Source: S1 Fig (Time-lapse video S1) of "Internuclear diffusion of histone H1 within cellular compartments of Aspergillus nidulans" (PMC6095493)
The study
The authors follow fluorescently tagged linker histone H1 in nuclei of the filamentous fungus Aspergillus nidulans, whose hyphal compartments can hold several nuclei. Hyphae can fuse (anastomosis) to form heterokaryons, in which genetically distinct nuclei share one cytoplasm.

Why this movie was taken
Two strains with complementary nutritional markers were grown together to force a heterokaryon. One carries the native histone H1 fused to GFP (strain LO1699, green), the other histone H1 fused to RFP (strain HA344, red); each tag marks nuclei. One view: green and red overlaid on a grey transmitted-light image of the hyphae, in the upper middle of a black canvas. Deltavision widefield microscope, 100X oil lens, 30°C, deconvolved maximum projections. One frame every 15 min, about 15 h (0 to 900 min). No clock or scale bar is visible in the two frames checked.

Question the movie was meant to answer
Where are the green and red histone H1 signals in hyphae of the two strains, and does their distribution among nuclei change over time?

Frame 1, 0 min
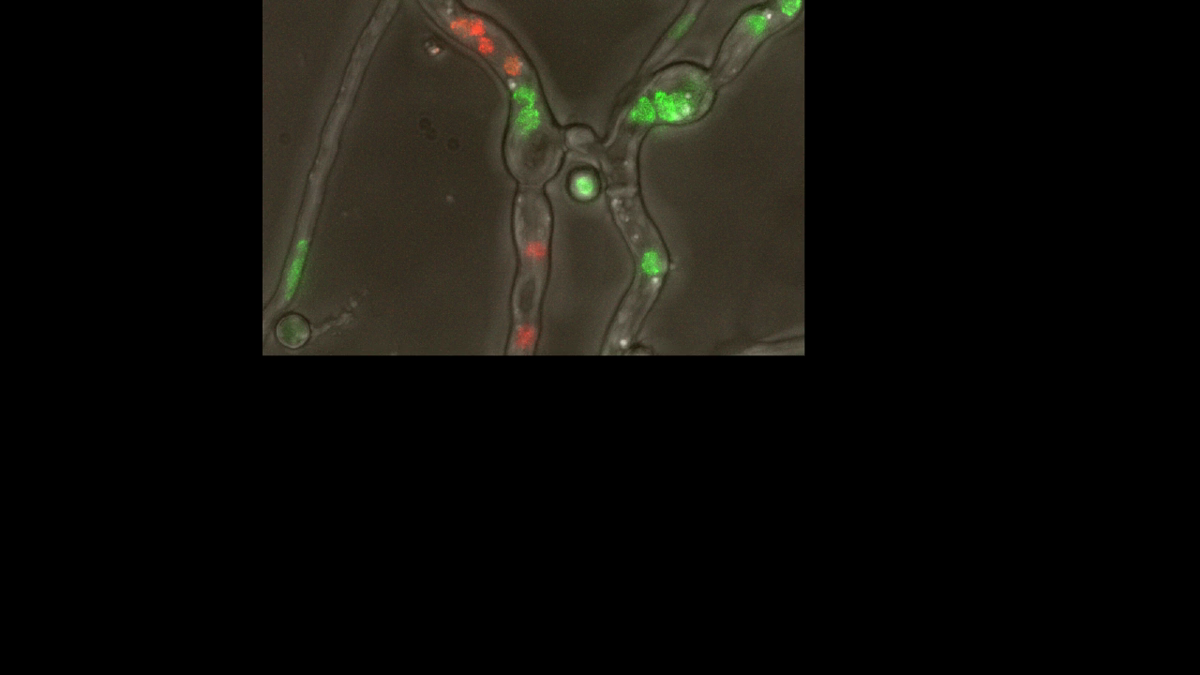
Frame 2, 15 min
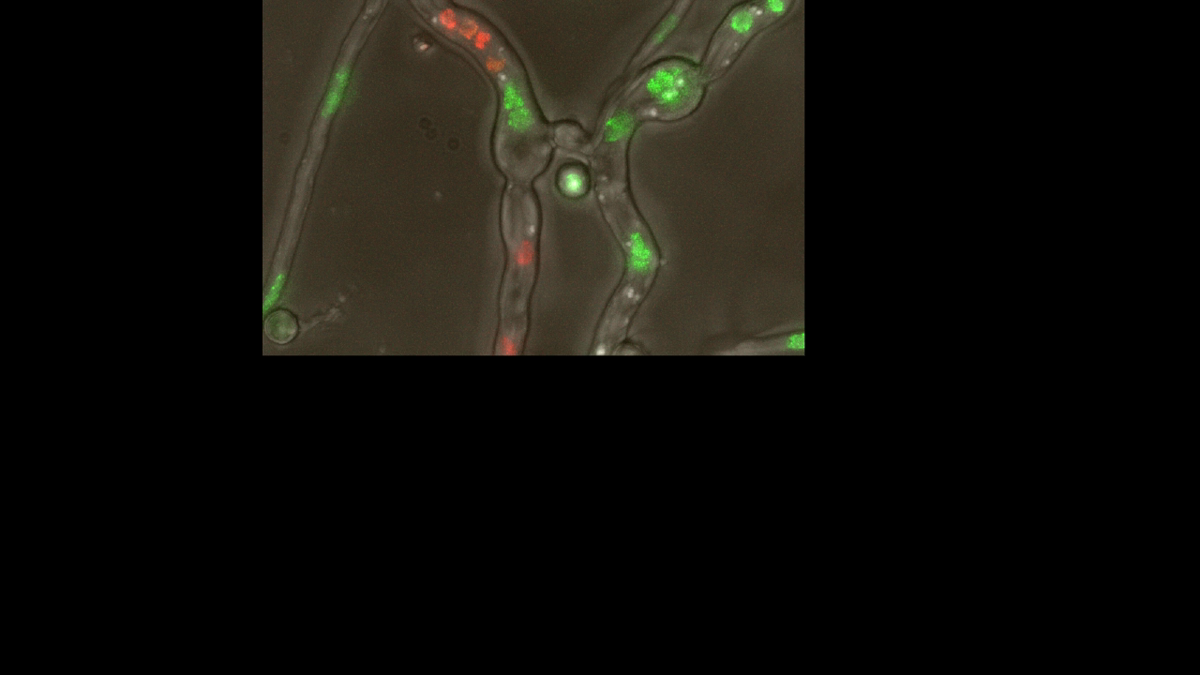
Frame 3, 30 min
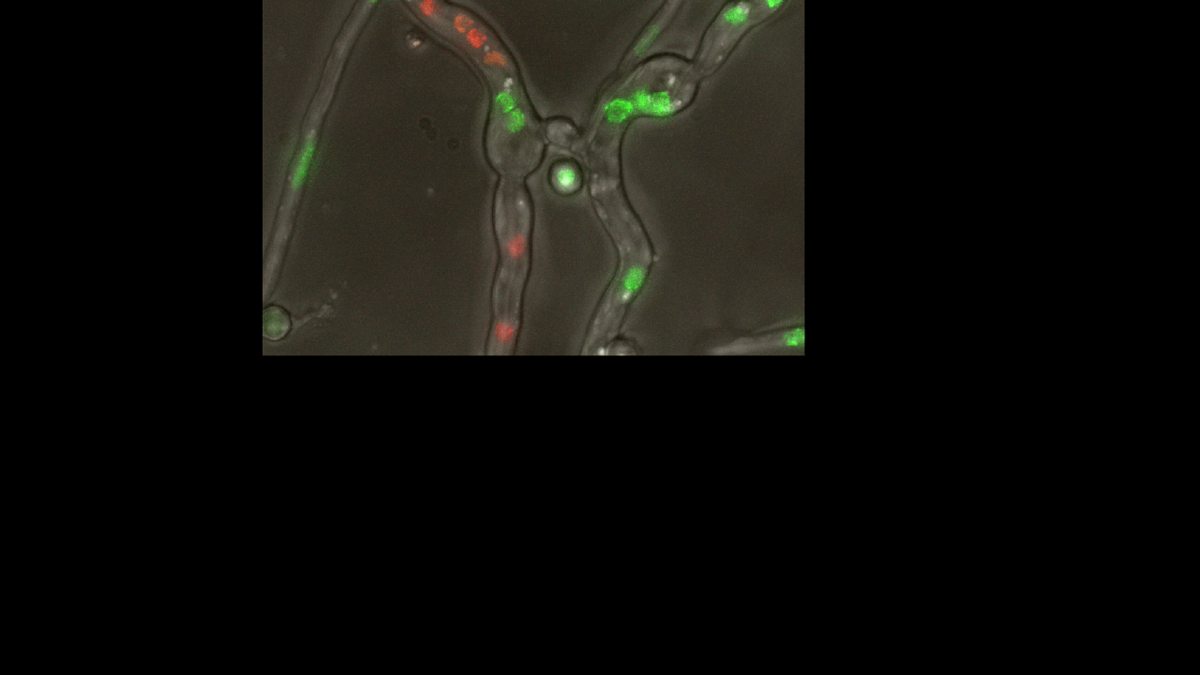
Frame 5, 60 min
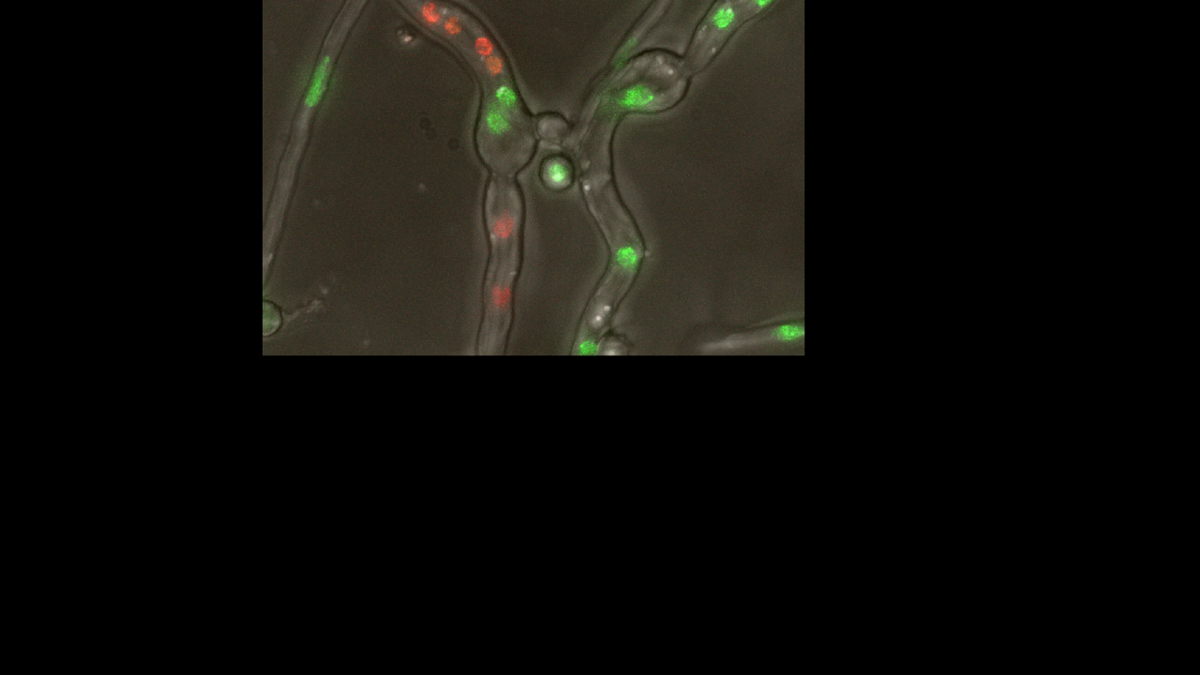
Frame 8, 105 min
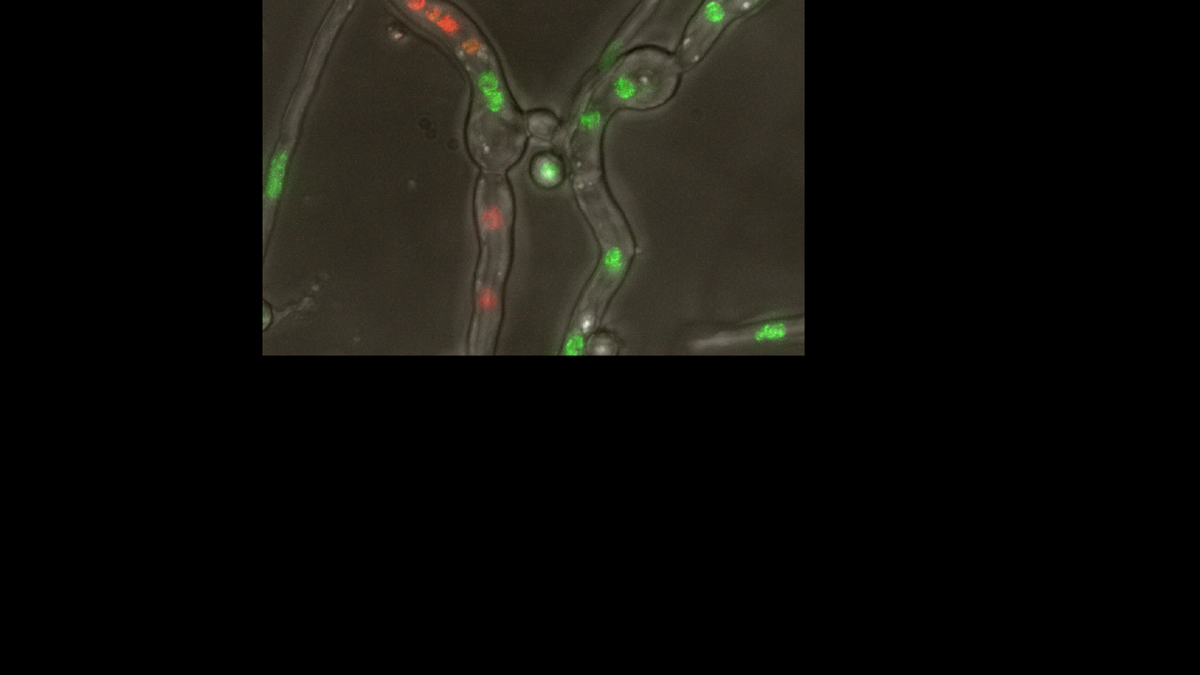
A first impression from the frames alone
Nuclei in one cytoplasm keep different H1 balances for hours despite contact and place swaps. Seen: at 0-30 min the RFP nucleus nearest the GFP pair and the third in the file look mixed, while the one between them is nearly pure RFP. The nearest nucleus gains GFP until about 270 min. Afterwards, nuclei with GFP near 0.2, 0.3 and 0.5 of RFP coexist through repeated crowding (notes' estimates on display-scaled projections). Established: histones are made in the cytoplasm and imported, so a freely shared pool should bring nuclei toward similar balances. Inference: nuclei differ in import, H1 turnover or time of arrival, or translation and import are local to each nucleus. The plateau after 270 min suggests that new supply or exchange slows.

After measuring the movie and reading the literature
Neighbouring nuclei stay unequally mixed for hours
In one fused fungal compartment, nuclei sharing a cytoplasm took up each other's tagged linker histone; uptake then slowed strongly, and two neighbouring nuclei kept different mixtures for about six and a half hours while they touched and swapped places.

When hyphae of two Aspergillus strains fuse, nuclei with green or red linker histone H1 share a cytoplasm. The first reader saw that red-strain nuclei in the fused compartment hold different green shares and keep them. In this one compartment of one movie, that holds. Its cause is untested: there is no cell-cycle marker, raw z-stack or unexposed control.

I removed the grey background per frame and took each nucleus's green fraction. Red nuclei in the unfused neighbouring compartment show no green, and green nuclei elsewhere no red, so the mixed colour is real. Early on, the fraction alternates along the file: nearest the green pair 0.19, next 0.05, third 0.11. All three rise over three hours; the fourth shows no clear trend. Green nuclei gain red, so exchange is two-way, and I saw no division in the part in view.

Later, two of two red-strain nuclei that could be followed, A and B, stay near 0.34 and 0.26 from 465 min. Their absolute green is flat. Their fraction rises slightly in raw values and falls slightly after a bleach correction that may be too strong, so uptake slowed several-fold but is not proven zero. Their gap, 0.084, does not measurably close; its half-life is at least about eight hours, and chance sorting would give 0.02 at most. Hue assigns identity in most frames, but from 735 to 810 min three nuclei in unchanged order keep their ranking in six of six frames. Nearness to green nuclei makes no difference for A or B.

One result goes against a general stop: nucleus C, which came into view at 735 min, was still gaining, faster than A or B but slower than the nearest nucleus had at first. That fits late arrival, one of the first reader's options and part of its refutation test.

The simplest reading is exposure history followed by quiescence. B gained fastest beside the green pair, nuclei overtake one another, and the only tip in view hardly grew. The paper says subapical compartments stop dividing and found negligible transfer in a non-mitotic one. Nucleus-specific import or local mRNA remains possible, and light damage could slow exchange equally.

Neither other movie tests the lasting gap: S2 is saturated and S3 is short and shows no exchange.

The paper already reports non-uniform sharing, with three stills of this movie. Fusarium fields with red, green and yellow nuclei are known. What remains new is the time course and the bound on gap closure: a quantified case of a reported phenomenon.

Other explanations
1. Nucleus-specific import, H1 turnover or ploidy, or local mRNA/translation (first reader), about 20%. For: N2 was brighter in red and gained less than N1; A and B stay apart. Against: nothing separates it from history, and C's gain favours late arrival. Includes steady state at different set points.
2. Imaging-induced arrest, about 15%. For: 15 h of exposure, strong red bleaching, almost no tip growth. Against: nothing decisive; no unexposed control.
3. Artefact (crosstalk, haze, bleaching, rank sorting) as the whole cause, about 5%. Against: controls, no distance effect, gap above the sorting null, fixed-order run. For: bleaching can account for the small late rise in gf, and the sign of the late slope depends on the correction.

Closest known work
Nearest, opened: PMC6095493, the source paper. Same: same movie; unequal H1 sharing between nuclei of one compartment, and negligible transfer in a non-mitotic compartment. Left as new: the per-nucleus time course, the slowing in A and B, and the bound on gap closure.
PMC5937734, Fusarium oxysporum H1-GFP/H1-mCherry (opened, passages): red, green and yellow nuclei in the same fields after 72 h; no kinetics.
PMC7600787, Syncytia in Fungi review (opened, passages): nuclear autonomy in a common cytoplasm; no H1 time course in those passages.
PMC8360590 (abstract only): model with mRNA kept near its source nucleus.
PMC4053610 (abstract only): H1 exchange with a mobile pool inside nuclei.
Roper et al. on Neurospora is known here only from the source paper's summary.

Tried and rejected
Crosstalk: rejected by single-strain nuclei in the same frames. Green haze: no distance effect. Rank sorting: rejected by the null and the fixed-order run. A complete stop of exchange for all nuclei: rejected, C still gains. Values of gf near 0.5-0.6 are overlapping nuclei and were excluded. Red in donor-side green nuclei (R about +1) is too close to background to claim. Linking A to N1 and B to N3 across 345-465 min is by hue and unproven. The first S2 crop missed the red compartment and was repeated. Frame 62 nearly repeats frame 61 and was not used.

